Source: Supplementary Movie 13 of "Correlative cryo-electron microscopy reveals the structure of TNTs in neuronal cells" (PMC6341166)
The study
The authors use light microscopy, cryo-electron tomography and FIB-SEM to examine tunneling nanotubes (TNTs), which are long, thin membranous connections between distant cells that do not adhere to the substrate, in two cultured neuronal cell lines (mouse CAD and human SH-SY5Y), and compare them with filopodia.

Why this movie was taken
It is a live-imaging companion to the structural work, made to examine the function of the connections in SH-SY5Y human neuroblastoma cells. No drug treatment or transfection is described for it. Wheat-germ agglutinin (WGA, green) labels cell membranes, including the thin connections; MitoTracker (red) labels mitochondria; overlap looks yellow or orange. Single two-colour panel, taken with a 60x oil objective at 37 °C; the methods give 20 to 30 s between z-stacks for live imaging. The printed clock runs from 00:00 to 22:20, most likely min:s (units are not printed). Scale bar 20 µm.

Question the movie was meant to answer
How do labelled mitochondria behave over time in relation to the thin connections between cells?

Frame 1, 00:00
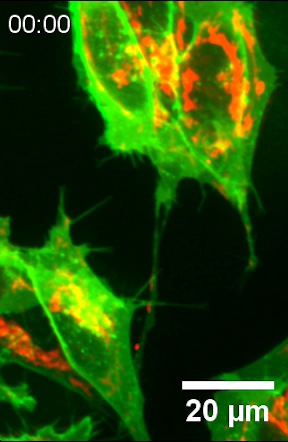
These human neuroblastoma cells carry their mitochondria mostly in the cell body, where the organelles supply ATP and buffer calcium, and extend thin membrane processes into the gaps between cells. WGA binds sugars on surface glycoproteins and so outlines membranes, while its intracellular spots are probably endocytic or Golgi membrane; MitoTracker marks mitochondria. In other work, TNTs are actin-based, and the correlative cryo-EM in this study showed that many are bundles of thinner tubes that can contain mitochondria. The movie asks whether mitochondria travel along such a connection, and whether any reach the other cell.

At the start, most mitochondria crowd around the nuclei of the packed upper cells and in the lower cell. The upper group sends out a tapering process that splits into fine strands, which converge and run about 22 µm to a filopodium of the lower cell, then some 15 µm further beside that cell's flank. Discrete mitochondria already sit where the strand nears this filopodium, with one more close to the flank, so cargo has entered, though from which cell is unknown. A neighbouring process also holds mitochondria but appears to end freely, and short filopodia fringe both cells, some crossing the long strand. Light microscopy cannot show whether the strand's end is open, or merely touching, and one frame gives no direction of movement.

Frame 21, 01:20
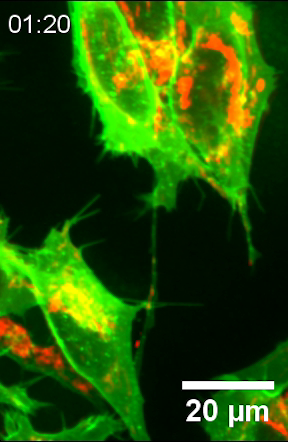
The connection persists, and its mitochondria begin to part company. A faint mitochondrial spot appears just above the group in the far half by 00:20 and creeps just over 1 µm toward the upper cells by 01:20. No spot is seen higher on the free strand beforehand, so it was probably drawn out of this group rather than newly entered from above. The brighter upper member of the group shifts about 2 µm the other way in the first 40 s, then rocks back and forth, while the one below it barely moves. This resembles stop-and-go motor transport, though a flexing strand could contribute. The mitochondrion beside the lower cell creeps less than 1 µm, so no delivery is seen.

The strand's root is remodelling: where two fine strands converged, one remains by 01:20, and the root has spread into a small foot with side filopodia. The second strand has probably merged with its partner or retracted. The lower cell's filopodia swing and shorten meanwhile, consistent with rapid actin turnover, whereas the long strand keeps its course. The neighbouring process still ends freely with a mitochondrion at its tip, showing that mitochondria can enter thin processes without a visible partner.

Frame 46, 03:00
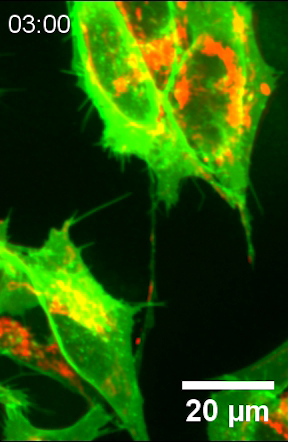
Mitochondria in the connection now all shift toward the upper cells, at different paces. The faint spot leads, climbing about 5 µm at roughly 0.05 µm/s, so it is carried steadily away from the lower cell. The two mitochondria in the far half also edge upward, the lower one by about 2 µm and the upper by about 1 µm, so that by 03:00 they form a single elongated body. They may have drawn together or fused, but overlap would look the same. The mitochondrion beside the lower cell creeps about 1 µm the same way. One organelle running while the others creep suggests that each engages its track separately.

As the foot narrows, the strand can be followed along its side up to the cell margin. The foot was therefore probably a lamella overlapping the strand rather than its root. The lower cell's filopodia are far more dynamic: one lengthens by about 6 µm while the one crossing the strand shortens by about 8 µm, so the strand evidently does not depend on that crossing filopodium's full length.

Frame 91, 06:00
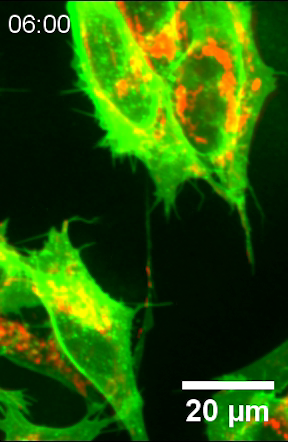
Mitochondria in the connection now set off toward the upper cells one after another. The faint leader climbs about 8 µm by 05:00 at 0.07 µm/s, then some 4 µm in the next 20 s, comes within 2–3 µm of the upper cell margin and is gone by 05:40. It may have entered an upper cell or left focus, so transfer is not established. The elongated body in the far half mostly holds its place until about 05:00, then draws out into a beaded chain about 4 µm further up.

The mitochondrion beside the lower cell elongates and divides, or parts from an overlapping neighbour. Its front piece detaches by 05:40, slips past the filopodial crossing and joins the free strand as the lowest spot by 06:00. The stretch beside the flank and the free strand are therefore one continuous path for mitochondria. The remainder follows by about 2 µm.

The lower cell's long filopodium first extends, then bends over to reach or cross the strand from about 04:00. By 06:00 it has shrunk to a wavy stub of about 7 µm, suggesting lost tension and actin disassembly. That brief encounter forms no lasting link, while the strand persists, though its upper part looks thinner or dimmer, perhaps from a change in focus.

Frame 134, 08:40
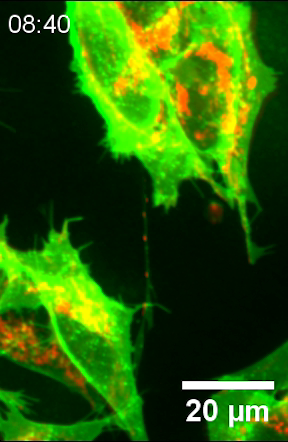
The connection now carries a convoy of mitochondria persistently toward the upper cells. The beaded chain separates into small bodies spaced along the strand, and they climb from the start of the interval. The first bright one covers about 15 µm at roughly 0.1 µm/s, behind a faint one that is within about 2 µm of the cell margin by 08:40. Followers travel less far, the lowest about 6 µm, and the spacing widens while the strand keeps its course, so the strand sliding as a whole is an unlikely explanation. Motors probably pull the bodies along. These runs are faster than the mean of about 0.03 µm/s for mitochondria in B-lymphoma nanotubes, where both microtubule and actin motors contribute [PMC11011538], and speed alone does not identify the track here. The separation could reflect fission or the unpacking of mitochondria that had only overlapped.

The mitochondrion beside the lower cell also moves about 5 µm up to the filopodial crossing, so it was not permanently anchored. By 08:40 the brighter leading bodies are still about 6 µm or more short of the upper cell margin, so no entry is shown. Meanwhile, the neighbouring process spreads a small lamella at its tip, suggesting local actin-driven protrusion.

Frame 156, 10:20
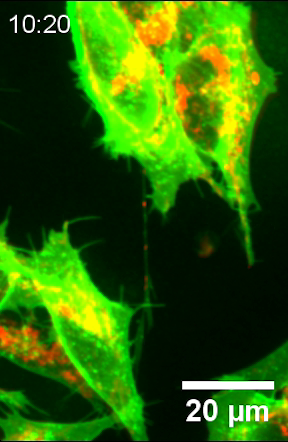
The strand now carries a whole convoy of mitochondria toward the upper cells, and the leaders reach the cell margin. The faint leader is gone by 09:00; the next climbs about 5 µm by 09:20 and is then lost just short of the margin; a third takes its place near the edge by 10:20. Entry into an upper cell is plausible, but dim signal or a change in focus could also hide them. Two followers advance about 6–7.5 µm, or 0.06–0.08 µm/s. The last mitochondrion lingers at the filopodial crossing until about 09:20, then its front climbs some 5 µm. Its delay while others moved favours separately engaged motors over bulk flow or sliding of the strand.

No mitochondrion visibly emerges from the lower cell behind the convoy, so this may be the upper cells retrieving their own organelles rather than transfer between cells. The neighbouring process loses its tip lamella by 09:00, so that protrusion was only brief, yet a mitochondrion remains near its tip.

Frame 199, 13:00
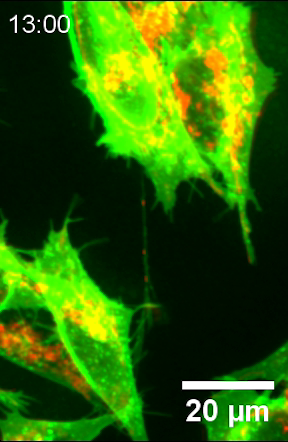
The convoy keeps running toward the upper cells, and one mitochondrion can now be followed onto the cell itself. The faint one near the margin at 10:20 is gone by 10:40. The next climbs about 7 µm at roughly 0.07 µm/s and reaches the same place by 12:00. At 12:20 it overlies the cell edge, and at 12:40 a spot that is probably the same mitochondrion lies about 1.5 µm further in, after which it can no longer be told from the cell's own signal. This is the clearest sign so far of entry into an upper cell, although a projected stack could also show it passing above or below the edge.

Behind it, one mitochondrion advances about 10 µm, nearly steadily. The elongated rear body separates by 11:00: its front part climbs some 6 µm, slowing toward the end, while the rest stays nearly still above the filopodial crossing. Fission or the parting of two neighbours would explain this, and the different speeds again favour individual motor engagement over bulk flow.

No mitochondrion is seen leaving the lower cell; the signal beside the crossing is a drifting body, not new cargo. Retrieval by the upper cells therefore remains as plausible as transfer.

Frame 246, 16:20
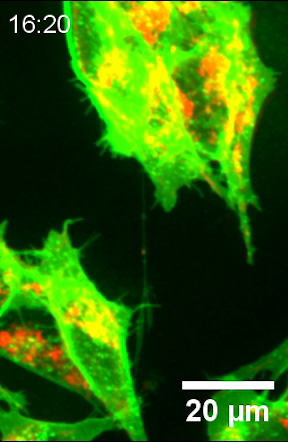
The connection is being emptied of mitochondria toward the upper cells, with no visible resupply from the lower cell. The leading mitochondrion climbs about 5 µm at nearly 0.09 µm/s by 14:00, pauses about 1 µm from the cell margin at 14:20, and is gone by 14:40, which fits entry into an upper cell. The next climbs about 9 µm by 15:20, then accelerates: it covers another 9 µm in 40 s, the last 6 µm at about 0.3 µm/s, reaches the margin at 16:00 and is gone by 16:20. Such a burst is expected of a motor-driven organelle and makes entry likely.

The rear body, nearly still before, now advances about 6 µm, pausing between 15:00 and 15:40, and is the only clear mitochondrion left in the strand. WGA-labelled spots without MitoTracker, probably vesicles, climb the same way, one at about 0.06 µm/s and another behind it at about 0.03 µm/s. Cargoes moving at different speeds at the same time argue against one flow carrying everything.

The body near the filopodial crossing wanders erratically off the strand and fades, so it is probably a loose fragment or vesicle, not cargo. The strand itself persists as its load leaves, so it does not need these mitochondria to stay intact over these minutes.

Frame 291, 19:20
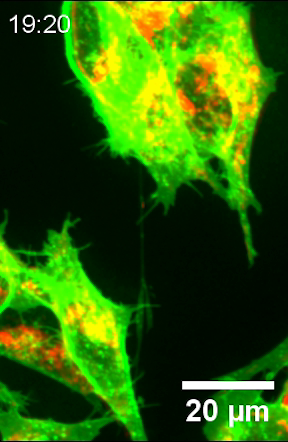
The last clear mitochondrion in the connection now makes its own run toward the upper cells, in a burst rather than a steady climb. It creeps less than 2 µm by 17:40, covers about 7 µm by 18:20 (roughly 0.18 µm/s, faster than most earlier runs but slower than the previous mitochondrion's final dash), then slows to about 1 µm over the last minute. Slow, fast and slow phases on a strand that keeps its course fit motors engaging and pausing. It ends about 8 µm short of the cell margin, so it has not entered a cell.

No mitochondrion follows from the lower cell, again consistent with upper cells retrieving their own organelles. The WGA spot behind it, which carries no MitoTracker, keeps an even pace of about 0.03 µm/s and is overtaken by none of these changes of speed, so the burst belongs to the mitochondrion and not to the whole strand.

By 19:20 an upper-cell filopodium crosses the strand just below the mitochondrion, without showing fusion. The neighbouring process extends a thin tip that curls and vanishes by 18:40, probably a brief actin-driven probe.

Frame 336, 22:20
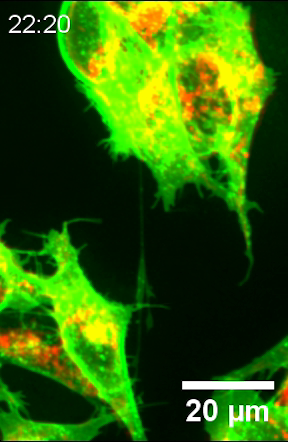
The last clear mitochondrion finishes its run toward the upper cells, leaving the free strand without MitoTracker signal. It moves in steps: about 3 µm by 20:20, a near pause until 20:40, then a climb at roughly 0.07 µm/s that brings it close to the cell margin at 21:40 and against it at 22:00. By 22:20 only a dim trace remains at the edge. Arrival at an upper cell is therefore seen, though the bright cell hides the entry itself.

The strand outlasts its cargo, and no replacement leaves the lower cell. The movie supports directed mitochondrial transport through the connection, probably by motors, but cannot distinguish transfer from retrieval by the upper cells.

Meanwhile, the strand's membrane spreads just above the lower cell's crossing filopodium. From about 20:40 a tapering sheet fills the space there and its apex advances about 5 µm up the strand by 22:20. Mitochondria left this stretch minutes earlier, so a growing lamella is more likely than membrane stretched by cargo.

The upper-cell filopodium leaves the strand by 20:20, touches it again around 21:00 and withdraws, so these contacts form no lasting link. The neighbouring process extends a tip about 6 µm, which then curls without finding a visible partner.

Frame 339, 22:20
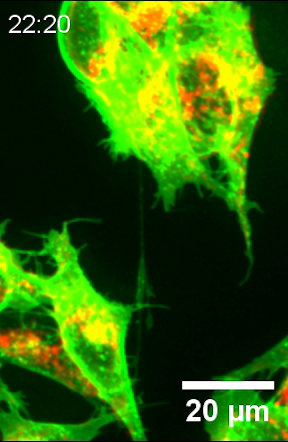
The system does not visibly change: the clock stays at 22:20 and the cells and their processes look the same, so this is the same time point held and adds no evidence about whether the last mitochondrion entered an upper cell.

The held view does show the connection's final state. WGA still traces a thin membrane strand up to the upper cells' margin, with no clear MitoTracker signal along its free length. The strand widens just above the lower cell's crossing filopodium, then continues faintly beside that cell's flank, where short filopodia reach toward it. The widening is probably a lamella, since it spread up the strand in the last two minutes, long after mitochondria had left that stretch; splaying of bundled tubes is also possible. Contact with the flank does not show that the strand opens into the lower cell, so directed transport toward the upper cells is supported, while transfer between cells remains unproven.

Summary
SH-SY5Y cells keep a thin, WGA-labelled membrane strand between the upper group and the flank of a lower cell, and mitochondria travel along it toward the upper cells. At 00:00 several already occupy its far half. A faint one separates from this group by 00:20 and climbs about 18 µm to near the upper margin by 05:20, while the brighter ones rock or creep. From about 05:00–06:00 these also separate and set off as a convoy, joined by a piece of the mitochondrion beside the lower cell. Typical runs are 0.06–0.1 µm/s, with pauses and bursts near 0.3 µm/s at 16:00 and 0.18 µm/s around 18:00. WGA spots without MitoTracker climb at the same time at other speeds, which fits individually engaged motors better than bulk flow or sliding. One after another the mitochondria disappear at or near the upper cell margin, and by 22:20 none is clear on the free strand. The strand persists without them. Filopodia touch it, bend and withdraw within minutes without forming visible lasting links, as expected of rapid actin turnover.

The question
The movie answers the question partly. It clearly shows mitochondria moving along a thin connection predominantly toward the upper cells: clustered in the far half at 00:00, spaced along the strand at 10:20, one left near the upper cells at 19:20, and none evident on the free strand at 22:20. One is followed onto an upper cell's edge at 12:20 and probably just inside it at 12:40, and others reach the margin at 16:00 and 22:00, so arrival is shown and entry is likely. Bright cell signal hides what follows, and focus or dimming could explain some losses. No mitochondrion is seen leaving the lower cell, and the strand's opening into either cell is unresolved. Cell-to-cell transfer therefore remains unproven; upper cells may be retrieving their own mitochondria.

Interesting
1. Almost every cargo runs toward the upper cells, but departures are staggered: one at 00:20, most at about 05:00–06:00, the last after 13:00. Release from local anchors near the filopodial crossing could explain this. I am sure of the direction and the staggering, not the cause. Actin retrograde flow is an alternative, but in HeLa protrusions it averages about 0.04 µm/s [PMC2518865], slower than most of these runs. Test it with dynein or myosin inhibition and with actin and microtubule labels.

2. WGA signal inside the upper cells rises for about 18 minutes, while the lower cell's changes much less. WGA endocytosis could explain this, but much of the display saturates and cell thickness or focus may contribute, so confidence is low to moderate. Test it with an endocytosis block and unsaturated imaging.

3. The strand spreads a tapering sheet just above the filopodial crossing after about 20:40, and its apex advances about 5 µm by 22:20, long after mitochondria left that stretch. It is probably a small lamella, or splaying of bundled tubes. I am sure of the spreading, unsure of its nature. Test it with correlative cryo-electron tomography and live actin imaging.

